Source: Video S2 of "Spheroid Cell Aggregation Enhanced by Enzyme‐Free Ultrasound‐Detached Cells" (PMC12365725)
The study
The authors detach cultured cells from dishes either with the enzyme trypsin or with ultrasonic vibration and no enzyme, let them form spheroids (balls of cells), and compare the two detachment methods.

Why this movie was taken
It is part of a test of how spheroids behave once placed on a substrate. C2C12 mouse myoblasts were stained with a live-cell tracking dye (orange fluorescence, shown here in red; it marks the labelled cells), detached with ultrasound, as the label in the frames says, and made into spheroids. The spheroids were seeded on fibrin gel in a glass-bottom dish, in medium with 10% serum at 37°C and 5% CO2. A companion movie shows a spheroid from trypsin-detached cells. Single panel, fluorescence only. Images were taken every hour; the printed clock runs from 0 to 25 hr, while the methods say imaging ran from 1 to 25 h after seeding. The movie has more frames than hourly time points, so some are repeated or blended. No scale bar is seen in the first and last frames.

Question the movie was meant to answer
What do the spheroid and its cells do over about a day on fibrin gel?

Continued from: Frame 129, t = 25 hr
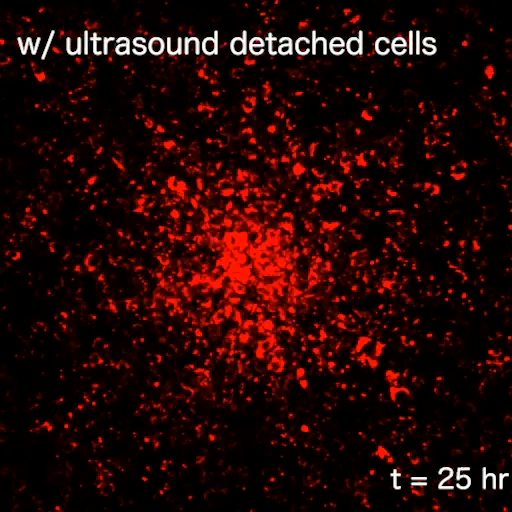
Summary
The spheroid is a contest between myoblast cohesion, probably cadherins plus actomyosin tension, and grip on fibrin, probably through integrins. At 0 hr cohesion holds the cells in one compact ball. By 3 hr cells have left the rim in all directions, spanning nearly twice the original diameter, and the core has widened slightly, probably by flattening. Through about 11 hr the front advances by roughly one cell width per hour, mostly as separate cells, until leaders reach the field edge. The steady, nearly radial advance fits active crawling, with crowding and contact inhibition probably directing it.

The reservoir empties from outside in. Its saturated centre holds its size until about 7 hr, shrinks steadily until about 15 hr, then becomes a perforated remnant that thins further, rearranges hourly and persists at 25 hr. Cohesion breaks piecemeal: one dense lobe stays clumped for hours and disperses slowly after about 19 hr. Cells next to the core lag from early on, and the slow zone spreads outward: just outside the mantle the typical step falls from about one cell width per hour to about a third by 14–16 hr, and midway out by 17–19 hr. The farthest cells stay faster. Rings, crescents and small bodies predominate, without lasting alignment or visible myotubes.

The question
On fibrin, the spheroid attaches promptly and disperses over a day into scattered myoblasts around a small, loosened remnant. The movie answers this clearly for overall behaviour: 0 hr shows the compact ball, 1–3 hr the first departures, 10 hr the broad radial spread, 15 hr the depleted reservoir, and 22–25 hr the remnant.

It answers only partly how cells do it. Hourly images make individual tracks uncertain, saturation hides the core's depth and health, and cells leave the field after about 11 hr, so final spread is unknown. The trypsin companion attaches as promptly, spreads at much the same pace, sheds similar separate ring-like cells and also slows late. Its core lasts longer, keeping about 7% of its solid area at 25 hr against 2% here, but it started about a fifth wider. With one spheroid each, prompt attachment and dispersal cannot be credited to ultrasound, and the faster emptying could reflect size. Size-matched replicates are needed. In CHO cells ultrasound spared integrin α5 that trypsin cut (PMC6820801), but cells may rebuild it while the spheroid forms.

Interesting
1. A slow zone spreads outward from the core (clearest from 8–10 to 17–19 hr). Neighbours may block cells or hold them by cadherins, later leavers may be less motile, or the fastest cells may simply have left the field. The slowing is fairly secure, its cause is not. Nuclear labels in a wider field, imaging every few minutes, and N-cadherin blocking would test it.

2. Few cells elongate, although C2C12 cells on stiff dishes commonly become spindle-shaped. Softness alone is a doubtful reason, because fibroblasts and stem cells spread fully on soft fibrin, which stiffens when pulled (PMC2711623). Cells may have entered the gel, where C2C12 stayed globular in dense, stiffer fibrin (PMC9164127), or thin protrusions may hold too little dye to show. Confidence is low. Membrane and actin labels with confocal stacks through labelled fibrin, with fibrin density varied and fibrin breakdown blocked by aprotinin, would separate these.

3. Many dye specks are smaller than the rings, in much the same share among scattered cells from 5 to 25 hr. They could be dye gathered in vesicles, pieces of incomplete rings in optical section, or fragments of dying cells; the steady share argues against a late wave of death. The specks are visible, but their identity is a guess. Membrane and nuclear labels plus a caspase reporter would tell.

